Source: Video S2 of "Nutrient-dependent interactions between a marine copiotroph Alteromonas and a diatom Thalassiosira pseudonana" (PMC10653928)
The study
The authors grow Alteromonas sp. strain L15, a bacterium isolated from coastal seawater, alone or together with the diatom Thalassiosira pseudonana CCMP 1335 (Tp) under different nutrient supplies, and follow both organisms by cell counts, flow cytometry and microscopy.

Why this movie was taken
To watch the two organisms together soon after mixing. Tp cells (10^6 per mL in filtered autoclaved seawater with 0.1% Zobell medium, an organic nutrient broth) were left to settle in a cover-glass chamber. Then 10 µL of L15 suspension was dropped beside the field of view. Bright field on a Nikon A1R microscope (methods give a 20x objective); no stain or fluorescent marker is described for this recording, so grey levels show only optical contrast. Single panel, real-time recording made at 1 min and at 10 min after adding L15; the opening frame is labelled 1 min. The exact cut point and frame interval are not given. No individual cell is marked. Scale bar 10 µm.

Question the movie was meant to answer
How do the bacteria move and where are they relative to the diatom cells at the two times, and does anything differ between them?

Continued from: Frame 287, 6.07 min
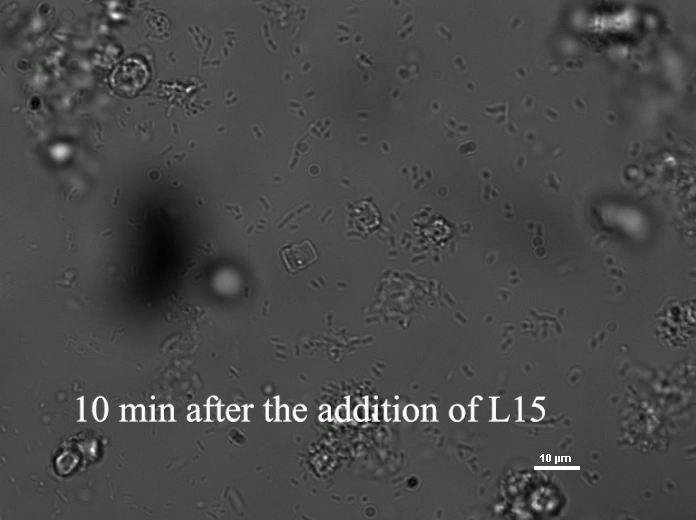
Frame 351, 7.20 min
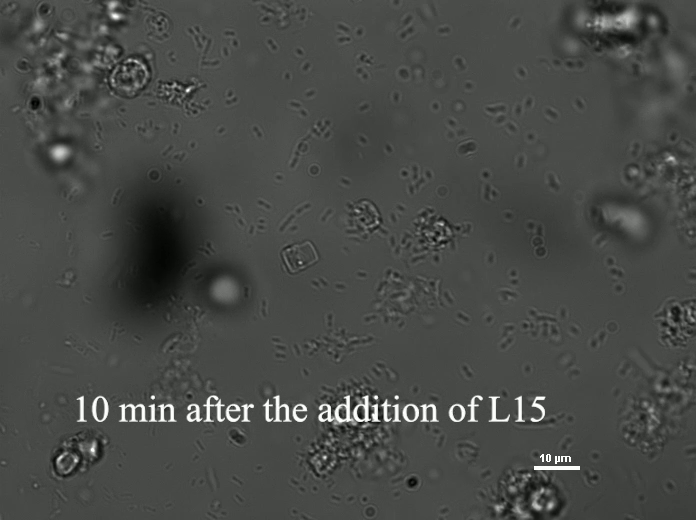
L15 still divides between cells that swim past and cells that hold on. The swimmer that had met the attached row is gone at once, so it did not stick. The other, at its attached pair, backs out along its own line, a reversal of the kind many singly flagellated bacteria use to change course. Later another swimmer crosses the bacterial chain above the pale rectangle and runs about 10 µm lengthwise into the space before the left coated diatom. Others cross open water for 17–23 µm in nearly straight paths. None visibly stops on a diatom.

Attached cells also move: in the small group above the right-hand coated diatom, rods change angle and spacing while the group stays put, consistent with loose, one-ended attachment. By contrast, the coats on both mid-field diatoms keep their overall outline, and the rectangle stays bare.

The blurred round body wanders back and forth by about 0.5–1 µm, ending up roughly 2 µm lower. Stirring by swimmers or weak, uneven currents explains this better than steady flow.

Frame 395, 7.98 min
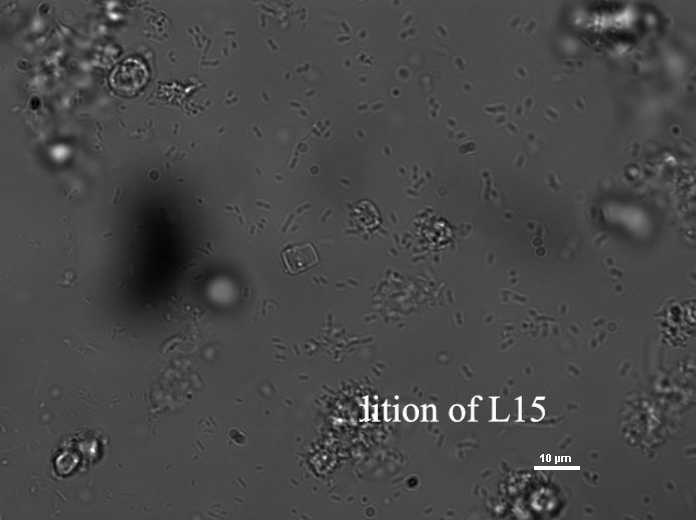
L15 is still pivoting on weak attachments while the coats on the diatoms hold. The oblique chain above the pale rectangle straightens, then bows, as expected of linked cells with some freedom to hinge. The V-shaped pair nearer the round body changes angle without leaving.

A slender upright rod or end-to-end pair right of the blurred round body looks hooked at the end of this stretch because a curved, faint swimmer has come round beside it. That swimmer approaches from below, passes to one side and bends over the top, while the upright pair itself stays as it was. A curved path this close to an attached cell fits swimming near the glass, where flagellated bacteria often circle. Elsewhere swimmers cover 9–14 µm of open water, and faint rounded spots beside the lower-left granular patch are probably other bacteria above the focal plane. None is seen attaching.

Both mid-field coats persist and the rectangle gains no bristles. The round body shifts under 1 µm. The retreating caption uncovers more of the patch, which is not new growth.

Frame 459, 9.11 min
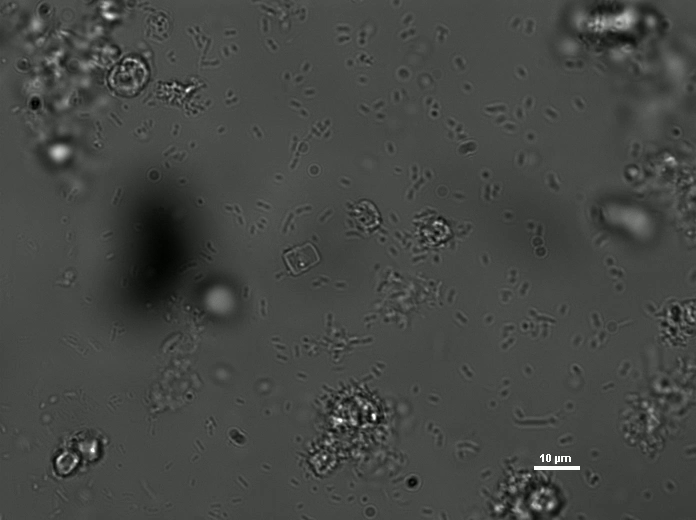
L15 holds the lower diatom clump with a dense fringe of outward-pointing rods, now that the caption no longer hides it. Refractile bodies inside suggest that diatoms form its core, coated like the two mid-field cells. At 1 min the clump's diatoms, including the small square one, had almost smooth edges with only one or two rods, so most of this coat is new.

A further arrival can be watched. Just off the pale rectangle's lower-left corner a dark dot comes into focus, as expected of a bacterium landing end-on, then tips over and lies as a rod pointing at the corner. A second small body appears near the opposite corner late on. Both may be stuck to the glass beside the shell and not to the shell itself.

To the right of the clump, a bacterial chain or filament about 9–10 µm long bows and then lies nearly straight, its ends still turned up, without travelling. This suits linked cells with some freedom to hinge, as in the oblique chain. Beside the rectangle, one rod in a short row tips upright and back, consistent with one-ended attachment.

Other cells still swim, two of them crossing about 20 µm between the clusters. The other coats persist, and the round body sinks roughly another 2 µm across the field.

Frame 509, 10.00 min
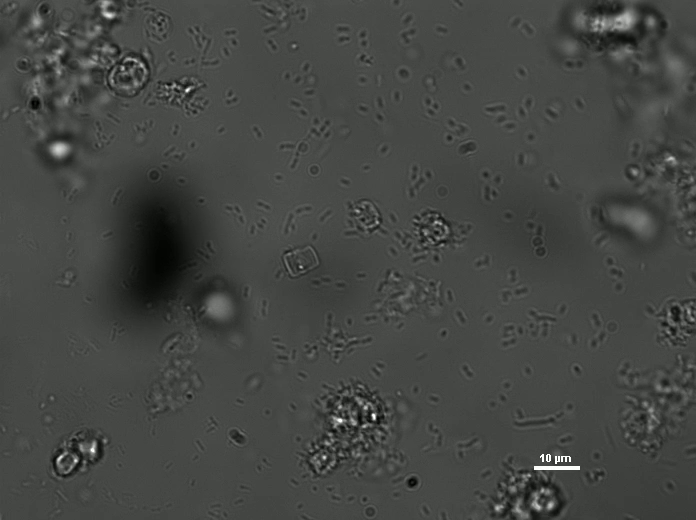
L15 ends the recording split between attached and swimming cells, much as at 1 min, but with many diatoms now coated. Both mid-field diatoms and the lower clump keep their bristle-like fringes, and the large disc keeps a speckled face and beaded rim. The lower-left pair has only a few knobs. The rod at the pale rectangle's lower-left corner remains, so it is more than a passing swimmer, though it may be stuck to the glass beside the shell.

Above the left coated diatom, a swimmer passes across the coat, briefly forms a V with an attached rod and moves on, about 16 µm in all, without joining either. Another covers about 24 µm near the upper-right chain. The bowed chain tilts without travelling.

Some diatoms look altered as well as coated: a refractile cell at the bottom of the field is duller than at 1 min although attached rods are as sharp as before. L15 is reported to need attachment to kill this diatom (PMC13059764), so early damage is possible, but bacteria lying on a cell could also change its look.

Comparing the clips, the clearest difference is where bacteria sit. Swimmers advance about 2 µm per recorded image in both, so no change in speed is shown. The unrecorded gap hides whether chemotaxis or chance collision followed by adhesion produced the coats.

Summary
*Thalassiosira pseudonana* cells cannot swim and lie settled on the glass, while L15 moves between swimming, weak tethering and firmer adhesion. The labels do not give elapsed time; the captions identify two short clips, at 1 and 10 min.

In the first clip (labels 1.00–5.7), most rods keep their places on the glass and some pivot about one end. Others swim. One circles an attached pair, then leaves on a 26 µm run (3.48–3.79); one touches a diatom without staying (3.48); one docks on an attached rod and departs (4.50–4.89). Near the end a bacterium reaches the right-hand mid-field diatom and stays on its edge (5.4–5.7). Apart from such single cells, the diatoms have no coats.

In the second clip (from about 5.8), bristle-like rods coat both mid-field diatoms and the lower clump, whose cells were nearly smooth before. Rods or similar bodies on the same stretch of open glass rise from about 60 to about 170. Nine minutes is probably too short for growth to account for this, so most presumably arrived from the added drop. The coats hold to 10.00 while swimmers cross the field. One cell lands beside the pale rectangle (about 8.5).

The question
Position differs clearly: at 1 min bacteria lie mostly between diatoms, whereas at 10 min they coat the two mid-field diatoms, the lower clump and a pale ring-shaped cell. The large disc is speckled and beaded, the lower-left pair has a few knobs, and the pale rectangle stays bare. Nearly three times as many bacteria also lie on open glass, so increased supply contributes, and attraction to diatoms is not proven.

Motion differs little. Both clips contain pivoting cells and swimmers with runs of up to about 25 µm. Longer runs average about 2 µm per recorded image in both; with no frame interval given, absolute speeds are unknown. More runs are seen at 10 min, as expected if more bacteria are present. Visits without sticking and one lasting arrival were seen, but most colonisation fell in the unrecorded gap, leaving chemotaxis and chance collision unresolved.

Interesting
1. L15 coats some diatoms and leaves neighbours nearly bare (6.03, 10.00). The pale rectangle may be an empty shell, but an equally pale ring is coated and the lower-left pair has contents. Diatom health, surface chemistry or chance could explain this. I am confident of the pattern, not its cause. Chlorophyll and viability imaging, with killed diatoms and inert beads as controls, would test it.

2. Some diatoms may be reacting. By 10 min the large disc's smooth face is speckled and a bottom cell is less refractile. A companion time-lapse shows smooth diatoms turning granular between about 6 and 9 min after L15, and L15 is reported to need attachment to kill this diatom, with killing induced by organic broth (PMC13059764). I am fairly confident of the change, unsure whether it is damage or bacteria lying on top. Imaging membrane integrity alongside labelled bacteria would decide.

3. Rods stand outward on diatoms and pivot on the glass, suggesting attachment by one pole, and visiting swimmers often leave. I am fairly confident that contact is end-on and that early contact is reversible. Flagellar or adhesin mutants would show what holds the cells.

4. Chains appear by 10 min above the rectangle and right of the lower clump, where none lay at 5.57. They may have arrived undivided or joined on the glass. Membrane dye and mixed fluorescent strains would tell.

